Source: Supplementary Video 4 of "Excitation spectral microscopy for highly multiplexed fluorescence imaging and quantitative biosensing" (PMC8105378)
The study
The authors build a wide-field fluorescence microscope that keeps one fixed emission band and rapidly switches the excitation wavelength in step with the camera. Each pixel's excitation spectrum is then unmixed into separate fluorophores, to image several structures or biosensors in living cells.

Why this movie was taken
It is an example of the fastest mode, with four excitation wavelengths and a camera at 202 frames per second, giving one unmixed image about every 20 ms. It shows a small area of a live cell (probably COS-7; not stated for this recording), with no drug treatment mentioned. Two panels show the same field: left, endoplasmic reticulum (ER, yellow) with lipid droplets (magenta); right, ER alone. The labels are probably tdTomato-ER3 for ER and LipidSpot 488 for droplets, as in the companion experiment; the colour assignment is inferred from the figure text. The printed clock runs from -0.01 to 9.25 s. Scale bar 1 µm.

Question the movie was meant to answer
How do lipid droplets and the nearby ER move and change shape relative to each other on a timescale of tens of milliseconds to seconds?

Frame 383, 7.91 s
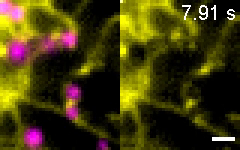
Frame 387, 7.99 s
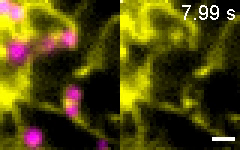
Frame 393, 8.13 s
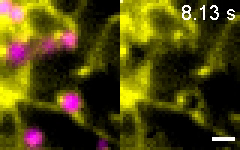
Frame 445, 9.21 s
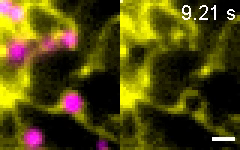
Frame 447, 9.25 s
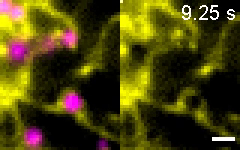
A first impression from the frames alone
Two droplets become one round droplet within a single 20 ms step, with no treatment mentioned. Frames: two distinct droplets are seen up to 8.09 s, and one larger, brighter round droplet from 8.11 s to the end. The earlier analysis found its dye signal close to the sum of the pair. Established knowledge: monolayers normally resist coalescence, and CIDE-type lipid transfer gradually shrinks one partner. Inference: this is rapid coalescence, and its cause (local monolayer composition, ER contact, light or dye stress) is unexplained.

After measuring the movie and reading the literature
Two fat droplets fuse within 20 milliseconds
Two fat droplets drawn together beside a membrane tubule snap into one round droplet within a single 20 ms image; it is real, but it is the event the paper itself names and plots, and I found the same snap twice more in one other movie.

What could not be tested comes first. The movie has one focal plane, so stacking of one droplet over another cannot be directly excluded. The display is clipped at both ends, so volume cannot be checked. Nothing was perturbed, so no cause was tested.

Lipid droplets are oil drops coated by a phospholipid monolayer and normally resist merging. Here two droplets beside an ER tubule stay about 1.2-1.3 um apart, approach from about 7.7 s, and are 0.61 um apart in frame 391 (8.09 s). In frame 392 (8.11 s) there is one round droplet near their midpoint, and it stays single for the remaining 1.14 s. No frames repeat and a lone droplet is steady. The observation is confirmed, with the frame number shifted by one.

Two measurements speak against the first reader or my own first reading. The merged signal is about 40% above the separate pair and is saturated, so 'close to the sum' does not hold in this display. And the larger area does not by itself exclude stacking: with a hidden offset of about 60 grey levels, simulated stacking gives the observed area and brightness, and only the width still differs (474 predicted, 556 nm seen).

Video 3 is the better test. It holds two mergers. One goes from axis ratio 1.76 to 1.03 with dye +4.7%. The other, between kept frames 663 and 665, goes from about 1.6 to 1.08 and then 1.02, dye about +4%, without saturation. Both become wider across the short axis. A third touching pair there did not fuse, nor did one in the sampled frames of Video 2. So 3 of 3 mergers, in 2 recordings, happened in one image; coalescence is about 90% likely.

The finding is the paper's own. Fig. 2h shows these frames, Fig. 2i plots the distance dropping to zero between 8.09 and 8.11 s, the caption says 'ER-mediated fusion of two lipid droplets', and the text proposes that an ER tubule draws them together and mediates fusion. The paper also reports the first Video 3 event; the second was not found in the passages read. One-step fusion was known with drugs at 10 s resolution.

The trigger is open. ER leaves the junction over frames 391-393, but an approach was seen in only 1 of 3 events. Light stress is not excluded: the mergers were in bright fast recordings, but at only 0.16-0.72 W/cm2, and the comparison with Video 2 is confounded.

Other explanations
1) Axial stacking, about 7%. For: one focal plane; with a hidden offset of about 60 levels it reproduces area and brightness. Against: width 474 versus 556 nm; midpoint position; no drift apart for 1.14 s; same behaviour in 3 events, with short-axis widening in Video 3.
2) CIDE-type slow transfer, under 1%. Against: neither droplet shrinks over frames 331-391.
3) Splice or unmixing artefact, about 2%. Against: no repeated frames, lone droplet steady. The mixed colours of frame 392 may be fusion caught mid-cycle of four excitations (inference).
4) Light or dye stress as trigger of real fusion: not excluded, about 20%. For: 3 mergers in about 15 s of bright fast recording, none seen in about 97 s sampled of 10 fps Video 2, for which typical power is lower (about 6 versus 27 uW); fusions in bleached areas blamed on intense laser elsewhere. Against: only 0.16-0.72 W/cm2; different cells, stains and sampling, so this comparison is confounded.
5) Low PC or high PE in the monolayer: untested here.

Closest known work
Nearest: PMC8105378 (opened): same event, same frames, same reading; nothing in the main finding is left as new.
PMC3009727 (opened): drug-triggered fusion, 73-75% of events spherical within one 10 s frame, volume conserved; no unequivocal constitutive fusion in NIH-3T3 over 5-30 min, though it cites about 15% from another group. Same: one-step merger. Differs: drugs, coarser time step.
PMC11672300 (opened): fusions in bleached areas attributed to intense laser.
PMC12692553 (opened): protein-free model, monolayer fusion rate-limiting, DOPE lowers the barrier.
Abstract only: PMC3237475 (FSP27 clustering then fusion), PMC5457427 (LDAH), PMC10866454 (PC supply).
Left over: one event in Video 3 not mentioned in the passages read, of the same kind as the reported ones.

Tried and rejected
Volume conservation from the main movie: rejected, saturated after fusion and clipped at the low end. My first claim that stacking was clearly excluded by area: withdrawn, since a hidden offset of about 60 levels removes the area and brightness gap. First Video 3 measurement used a wrong window and gave nothing; redone. A touching pair in Video 3 tracked as a negative showed no jump (largest drop 0.14, against 0.51 for the second event), but its axis ratio in that window was 2.15-2.29 throughout, so it stayed unfused. ER-first versus fusion-first order: not resolvable. Searches for light-induced or millisecond LD fusion gave no closer match.

